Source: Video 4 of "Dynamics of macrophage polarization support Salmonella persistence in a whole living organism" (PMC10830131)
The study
The authors inject Salmonella Typhimurium into the hindbrain ventricle, a closed brain cavity, of zebrafish embryos 2 days after fertilization, and follow bacteria and innate immune cells in the living, anaesthetised animal over hours to days.

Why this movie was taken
To view two types of immune cell together in the first hours after injection. Embryos are Tg(mfap4:mCherry-F/mpx:GFP): macrophages are red (membrane-targeted mCherry) and neutrophils are green (GFP). The bacteria carry the far-red protein E2-Crimson, shown in magenta. Left panel: control embryo injected with PBS (saline). Right panel: embryo injected with Salmonella. The paper notes auto-fluorescence in the matching figure, so magenta is not necessarily all bacteria. Each frame is a maximum projection of a spinning-disk confocal stack, one stack per hour. The printed clock runs from 3 to 14 hours post-infection (hpi). Scale bar 30 µm.

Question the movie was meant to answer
How do the amount and position of macrophages and neutrophils in the imaged region compare between the two embryos, and how do they change over these hours?

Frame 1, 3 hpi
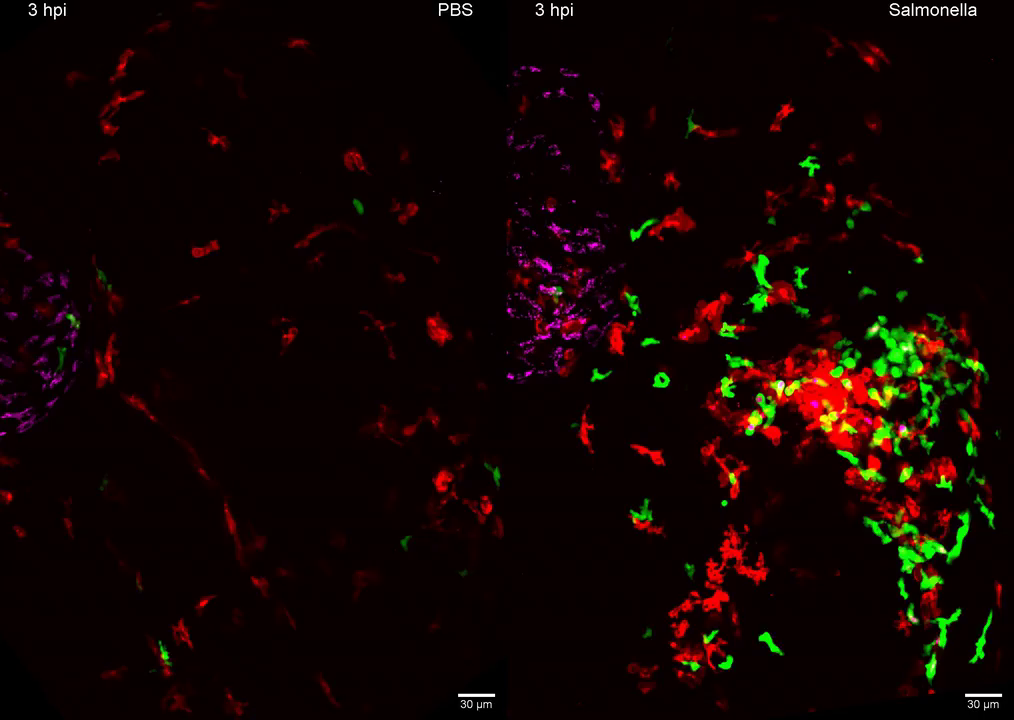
At 3 hpi the infected embryo already has a large innate response concentrated in one part of the hindbrain region. The embryo has no mature adaptive immunity at this age, so defence rests on two phagocytes: mfap4-labelled macrophages, which patrol tissue and engulf microbes, and mpx-labelled neutrophils, fast killers that normally stay mostly outside the brain. In other zebrafish infections, bacterial products and host chemokines and cytokines draw both in. Salmonella can also survive inside macrophages, so uptake need not mean clearance. The saline embryo controls for the needle wound and fluid.

In that control, macrophages are scattered singly, many elongated or branched, and only a few neutrophils are present, so injection alone has gathered little. With Salmonella, macrophages pack into a dense mass, with neutrophils intermingled and crowded along one flank. Many neutrophils there are rounded, while those at the margins are stretched, a shape suggesting migration. A second macrophage group holds few neutrophils. Three hours is too short for division to explain this, so recruitment is likely, though it preceded filming.

Compact E2-Crimson-channel spots within the mass are probably bacteria, perhaps engulfed, but projection cannot prove it. The speckled patch beside the brain, probably the eye, appears in both embryos and is therefore likely autofluorescence.

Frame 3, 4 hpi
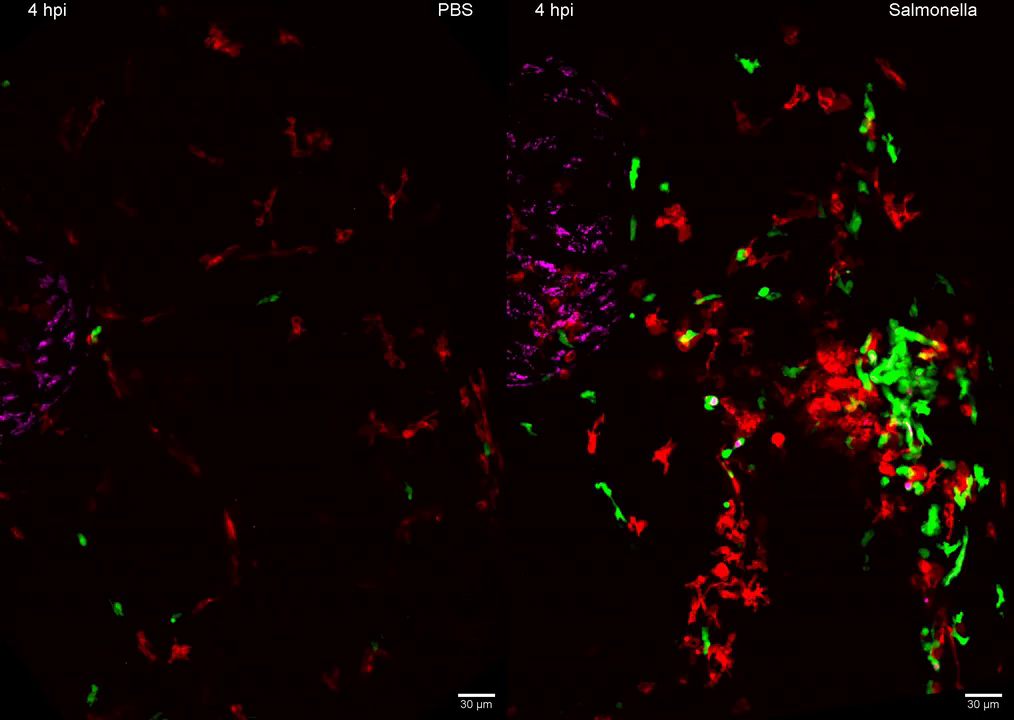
The infected embryo's neutrophils are reorganising, and their number in view is already falling: GFP-covered area has dropped by roughly 30% in an hour, with no such fall in saline. At 3 hpi many were rounded and mixed through the macrophage mass. Now few overlap its core, and they form a tight, interlocking cluster of mostly elongated cells along its flank. The shape change suggests active crawling. Neutrophils in mouse, zebrafish and human systems swarm by relaying leukotriene B4 (PMC9038224), which could explain this packing, but hourly frames cannot trace individual paths. Tighter packing and overlap would hide some cells; others may have left or died.

The macrophage mass is looser and dimmer, through dispersal, cell loss or a depth shift; saline mfap4 signal has dimmed too, so part of the dimming is not a response to infection. The second macrophage group remains rich in branched cells and poor in neutrophils, so the two cell types are not positioned identically.

Compact E2-Crimson spots overlap a few rounded neutrophils away from the core, consistent with bacterial uptake. Similar overlaps existed at 3 hpi, so neutrophils as well as macrophages probably handle bacteria.

Saline macrophages and the few neutrophils changed position without gathering, as expected of patrolling cells.

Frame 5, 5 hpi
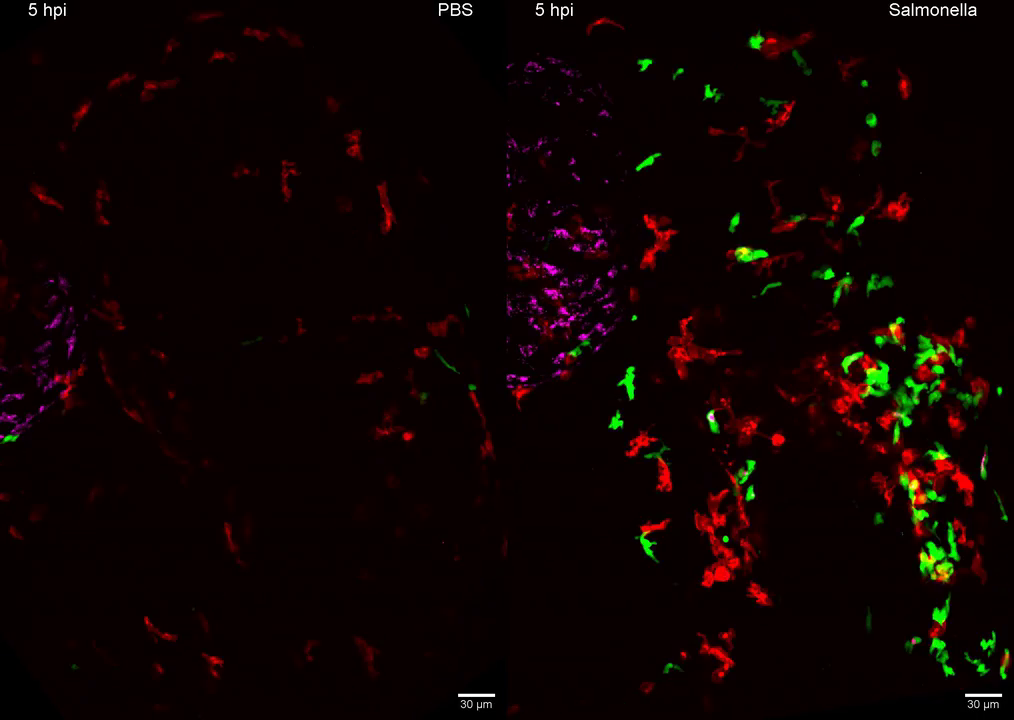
The dense macrophage mass is coming apart, and the neutrophil cluster beside it is breaking up within an hour of forming. In the mass's core the mfap4-covered area has fallen by about two thirds since 4 hpi, far more than the slight fall in saline, so this is mainly real dispersal, loss or a local depth shift. Its macrophages are now separate cells interspersed with neutrophils rather than beside them.

The neutrophils' tight core has opened into smaller groups, and many now lie farther along the same flank, where a compact new group has formed. About four fifths of the flank's GFP area remains, so redistribution explains this better than wholesale loss. Swarming mouse neutrophils stop one another as their attractant receptors desensitise, and in zebrafish wounds desensitisation lets clusters disperse (PMC9038224); something similar may act here, or the bacterial and chemokine cues may have shifted.

Overlapping mfap4 and mpx signals could mean contact, macrophages engulfing dying neutrophils, or simple projection. The second macrophage group still holds few neutrophils.

One neutrophil with an E2-Crimson spot, rounded at 4 hpi, has an elongated counterpart about 15 µm away; if it is the same cell, it changed shape and shifted a little with its probable bacterial cargo. Saline macrophages remain scattered, with very few neutrophils.

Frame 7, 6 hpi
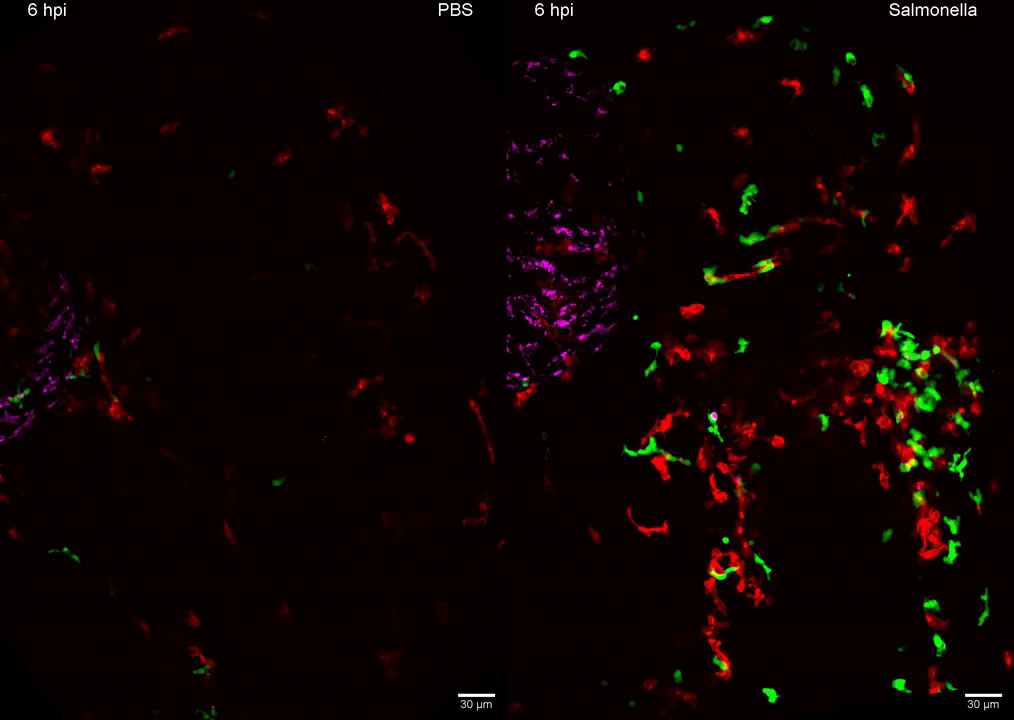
The neutrophil gathering is shrinking from its far end. The compact group that had formed farther along the flank at 5 hpi has mostly gone, leaving macrophages with a few neutrophils beside them, while neutrophils nearer the original site stay in loose clumps among macrophages, in about the amount seen at 5 hpi. The far group therefore lasted about an hour, and its cells did not measurably swell the original gathering; they may have left the field, changed depth or died. Short-lived clusters would fit local attractant sources that appear and fade, perhaps around bacteria or dying cells, though hourly frames cannot trace individuals.

The mass's core is now nearly empty of bright macrophages. The second macrophage group has spread into a thinner string and still holds few neutrophils. Elsewhere, neutrophils line up with two long, thin macrophages, possibly by contact or along a shared tissue track; their oblique course, running out from the presumed midline toward the eye, suggests the fold between midbrain and hindbrain.

A neutrophil with an E2-Crimson spot remains almost where one was at 5 hpi. If it is the same cell, its probable bacterial cargo has not been cleared within the hour.

Saline neutrophils remain few and scattered, as do the macrophages.

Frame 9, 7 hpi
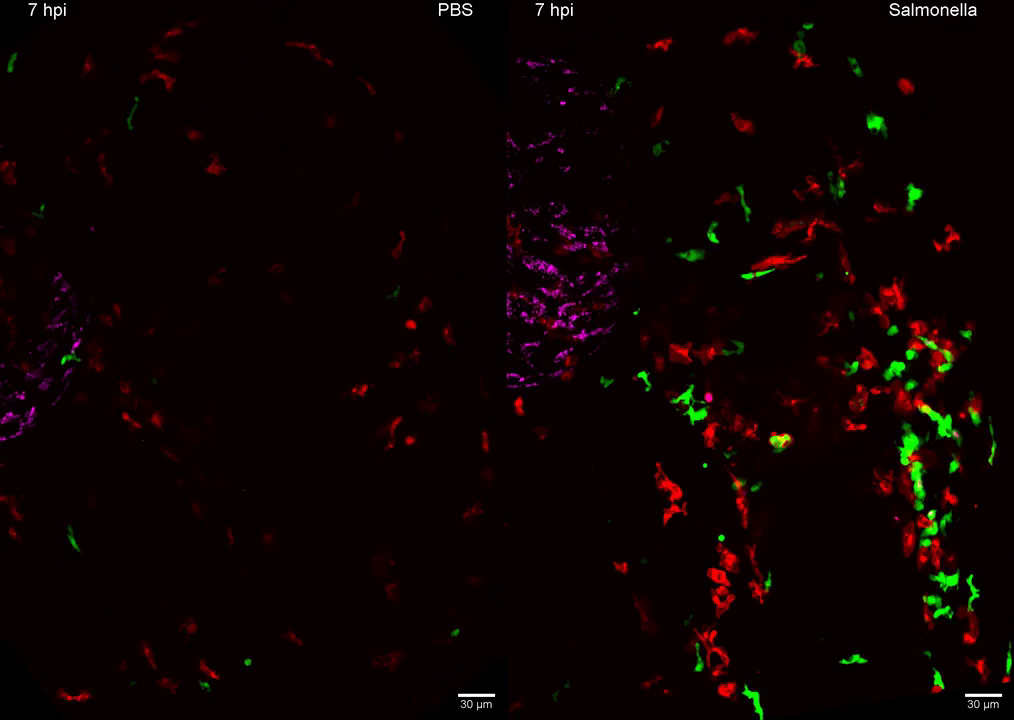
The infected embryo's neutrophils are on the move again: the loose clumps near the original site have given way to a chain running along the same flank, with macrophages interspersed beside it. The flank's total GFP area is almost unchanged while its weight has shifted away from the original site, so this is redistribution. Attractant cues there probably persist and move, or a tissue border guides the cells. In the second macrophage group, neutrophils remain few among the macrophages, but branched ones gather at its upper end.

Near where an E2-Crimson spot overlapped a neutrophil at 6 hpi, a compact spot about 15 µm away now lies outside GFP signal, with branched neutrophils alongside and no clear macrophage body around it. Its neutrophil may have died or released it, or this may be another spot. The overlay mixes E2-Crimson into the mfap4 display, so the spot itself cannot show a macrophage host. Close by, where a rounded macrophage sat, mfap4 signal now surrounds compact GFP. That fits a macrophage engulfing a neutrophil, which if infected could hand live Salmonella to a host cell they can survive in. Neutrophils can also engulf dead infected macrophages, as in zebrafish Shigella infection (PMC3764221), and overlap in projection remains possible.

Most neutrophils have left the long macrophages, but one stretched cell still lies along one of them. Saline cells have moved but remain sparse and ungathered.

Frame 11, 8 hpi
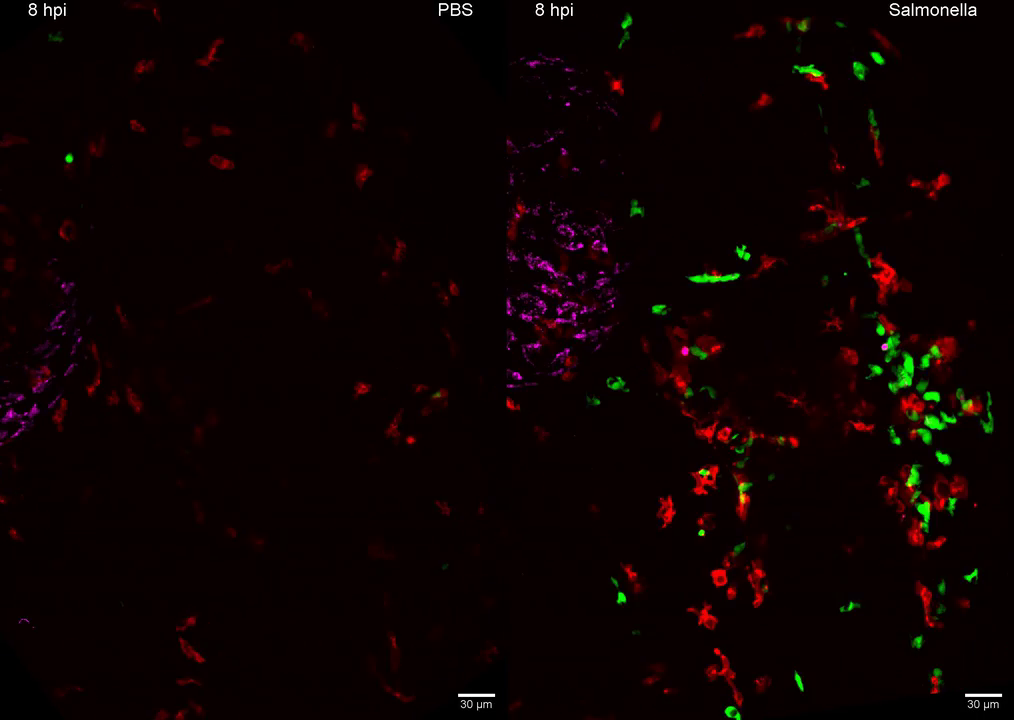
The infected embryo's flank neutrophils are concentrating again near the original site. The chain has broken into separate, mostly compact cells gathered beside macrophages there, and its far end is now sparse. The flank as a whole has lost about a quarter of its GFP area, and the gain near the original site is smaller than the loss farther along, so some cells probably moved back while others left, died or changed depth. Shifting attractant sources remain a possible cause.

In the second macrophage group, macrophages are probably clearing dying neutrophils. At 7 hpi, small round GFP bodies, much smaller than whole neutrophils, lay free near it. Now a branched macrophage there holds compact GFP pieces among dark, vacuole-like spaces, and another small GFP body has mfap4 signal against it. This strengthens the engulfment idea, although the GFP-filled macrophage seen at 7 hpi is no longer recognisable, so its fate is unknown.

A bright E2-Crimson spot lies about 40 µm from the earlier one, over dim mfap4 signal, and a fainter one sits at the edge of a rounded, bright macrophage in the second group, the clearer sign of bacteria in a macrophage. Another lies at the edge of the flank neutrophils, its host cell unclear.

Saline macrophages remain scattered; neutrophils are very few, one of them rounded.

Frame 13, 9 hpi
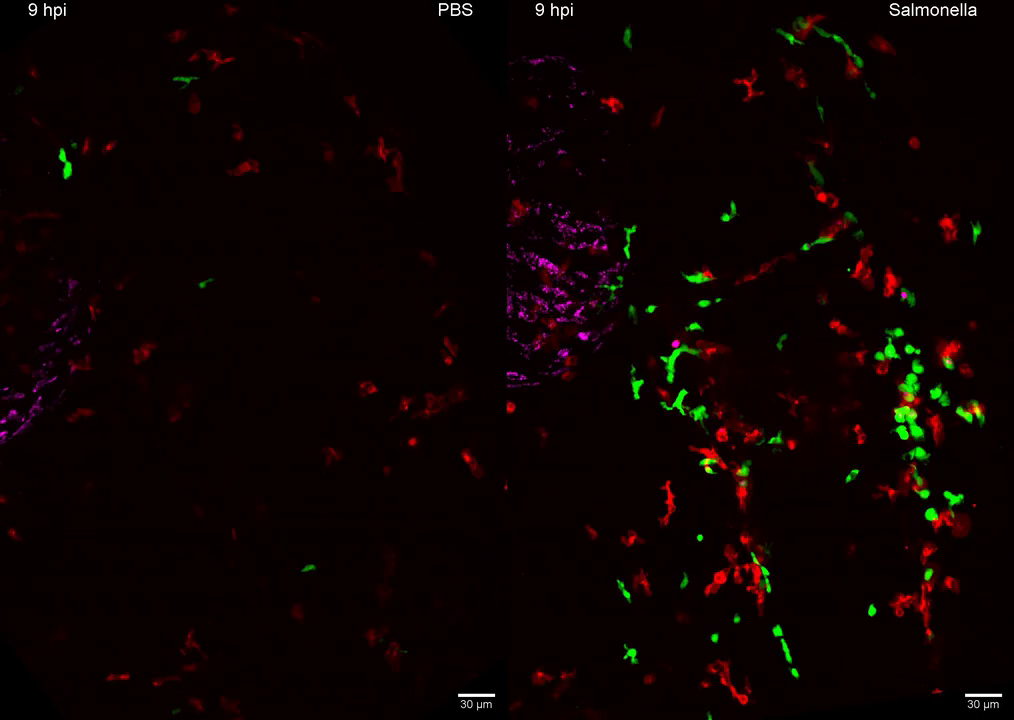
Neutrophils are now entering the second macrophage tract, whose GFP area has risen about fourfold in an hour. Apart from branched cells near its upper end at 6 and 7 hpi, it had held few since the mass dispersed. Bright, branched or stretched cells, shapes typical of crawling, lie along its upper part, and others form thin files beside macrophages farther down. Its macrophages or bacteria may now be emitting attractant. The original flank lost almost no neutrophil signal over the same hour and the total in view rose, so many of these cells probably came from outside the field or another depth, though none was followed.

On that flank, neutrophils remain numerous but many have rounded up into a column, some overlapping mfap4 signal. Rounding suggests arrest, perhaps during phagocytosis or before death. It need not be terminal: where the saline embryo had a rounded neutrophil at 8 hpi, a two-lobed, elongated one now sits.

An E2-Crimson spot persists in the second group, now touching a branched neutrophil; another lies against a dimmer neutrophil beyond the flank column. Probable bacteria therefore remain. A small GFP body that had mfap4 signal nearby now lies free, weakening the engulfment case there.

Saline neutrophils, slightly more visible and mostly elongated, remain scattered, as do macrophages.

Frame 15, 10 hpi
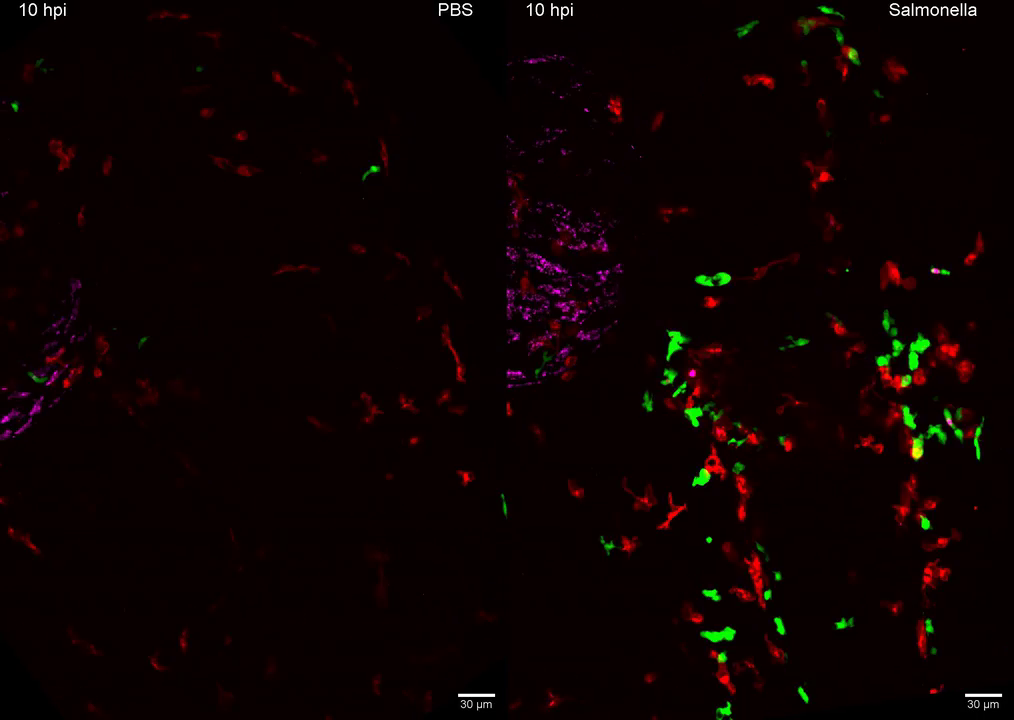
The infected embryo's neutrophils have broken up the rounded column on the original flank. The flank has lost about 30% of its GFP area, and most of the cells still there are irregular or stretched. Rounding at 9 hpi may therefore have been a reversible pause for some, while others may have died, left or been replaced. Macrophages now stand out between them, and one compact cell carries overlapping GFP and mfap4 signal, which could mean engulfment or simple projection.

The second macrophage group keeps its neutrophils and gains slightly, so the two macrophage-rich tracts now hold about equal neutrophil signal. A macrophage in the second group encloses a round dark space, probably a large vacuole, with a neutrophil against it, but nothing shows what it swallowed. Neutrophils have thinned along the path toward the far end of the region, so the gathering is now concentrated on the two tracts.

E2-Crimson spots now lie within two elongated neutrophils near the flank, suggesting that cells with probable bacterial cargo can still crawl. The spot in the second group persists, now beside dim mfap4 signal rather than a neutrophil.

Saline cells remain sparse and ungathered.

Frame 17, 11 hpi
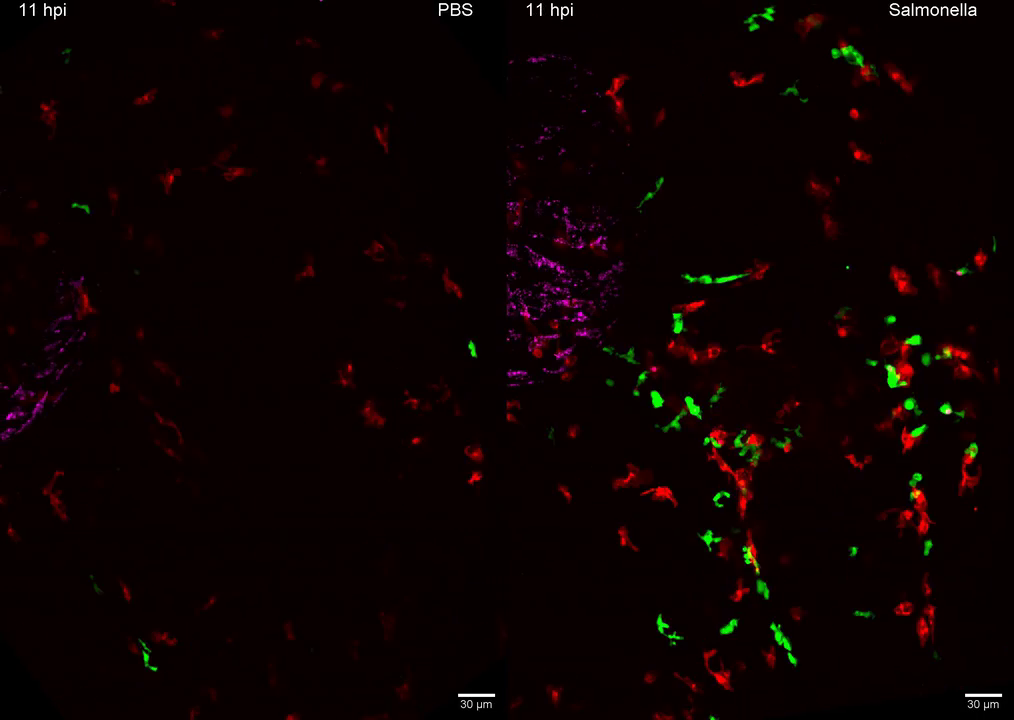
The balance of neutrophils in the infected embryo has tipped from the original flank to the second macrophage tract. On the flank, GFP area has fallen by more than a quarter since 10 hpi, and neutrophils have thinned into separate, smaller cells, many rounded and some overlapping mfap4 signal, so rounding has returned there. The second tract has not gained by the amount the flank lost, so departure, death or engulfment must contribute, or cells have moved out of depth. In zebrafish infected at another site, Salmonella itself kills neutrophils by pyroptosis and apoptosis (PMC12830592).

In the second group, neutrophils, several curved or branched, now mingle with macrophages, and lobed GFP pieces lie along one elongated macrophage. That suggests close contact or uptake, though projection could also produce it. The vacuolated macrophage is no longer recognisable.

Beyond this group, a compact neutrophil body has been replaced by a long, thin one reaching a macrophage, as expected of a resumed crawl.

Near the flank, a rounded neutrophil with an E2-Crimson spot sits close to where an elongated one was. If it is the same cell, it has paused with its probable bacterial cargo. The second group's spot is dimmer and about 30 µm away, so its carrier probably moved; dimming alone does not show killing.

Saline neutrophils remain few and scattered.

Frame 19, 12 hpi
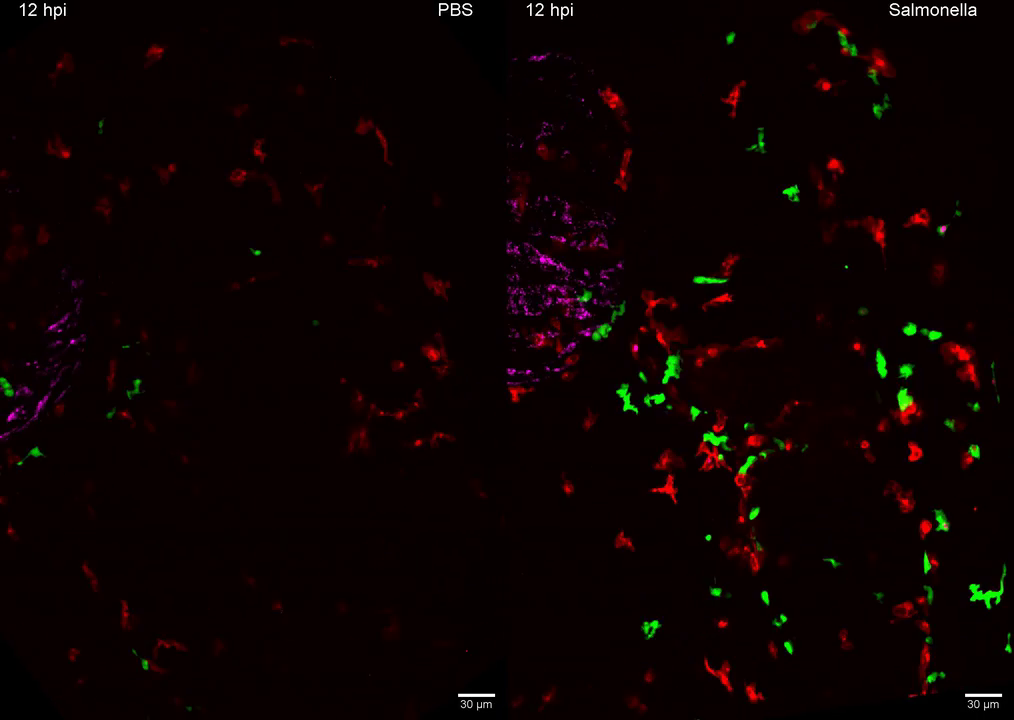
The infected embryo's neutrophils are spreading out along both macrophage tracts. On the original flank, the upper part keeps a few neutrophils, now more clearly separated from macrophages, while slender ones form a file among macrophages farther down, and a large, branched neutrophil or tight group has appeared beyond it. In the second group, bright neutrophils have shifted toward the eye and the lower tract holds smaller, compact ones. The lobed GFP along its elongated macrophage is mostly gone; digestion or simple separation could explain that.

Probable bacterial cargo is also changing place. The rounded neutrophil with an E2-Crimson spot has gone from the flank, and an irregular one with a fainter spot lies about 90 µm down it. A second, brighter spot, on a neutrophil at the flank's upper end at 11 hpi, now lies on one about 40 µm farther toward the midbrain. Both distances are easy for a crawling neutrophil in an hour, so cargo may be spreading, though identity is unproven. The second group's spot is brighter again and lies beside dim mfap4 signal, without GFP, so its earlier dimming was probably not killing.

Saline neutrophils are slightly more numerous, several near the eye, but remain far fewer than in infection.

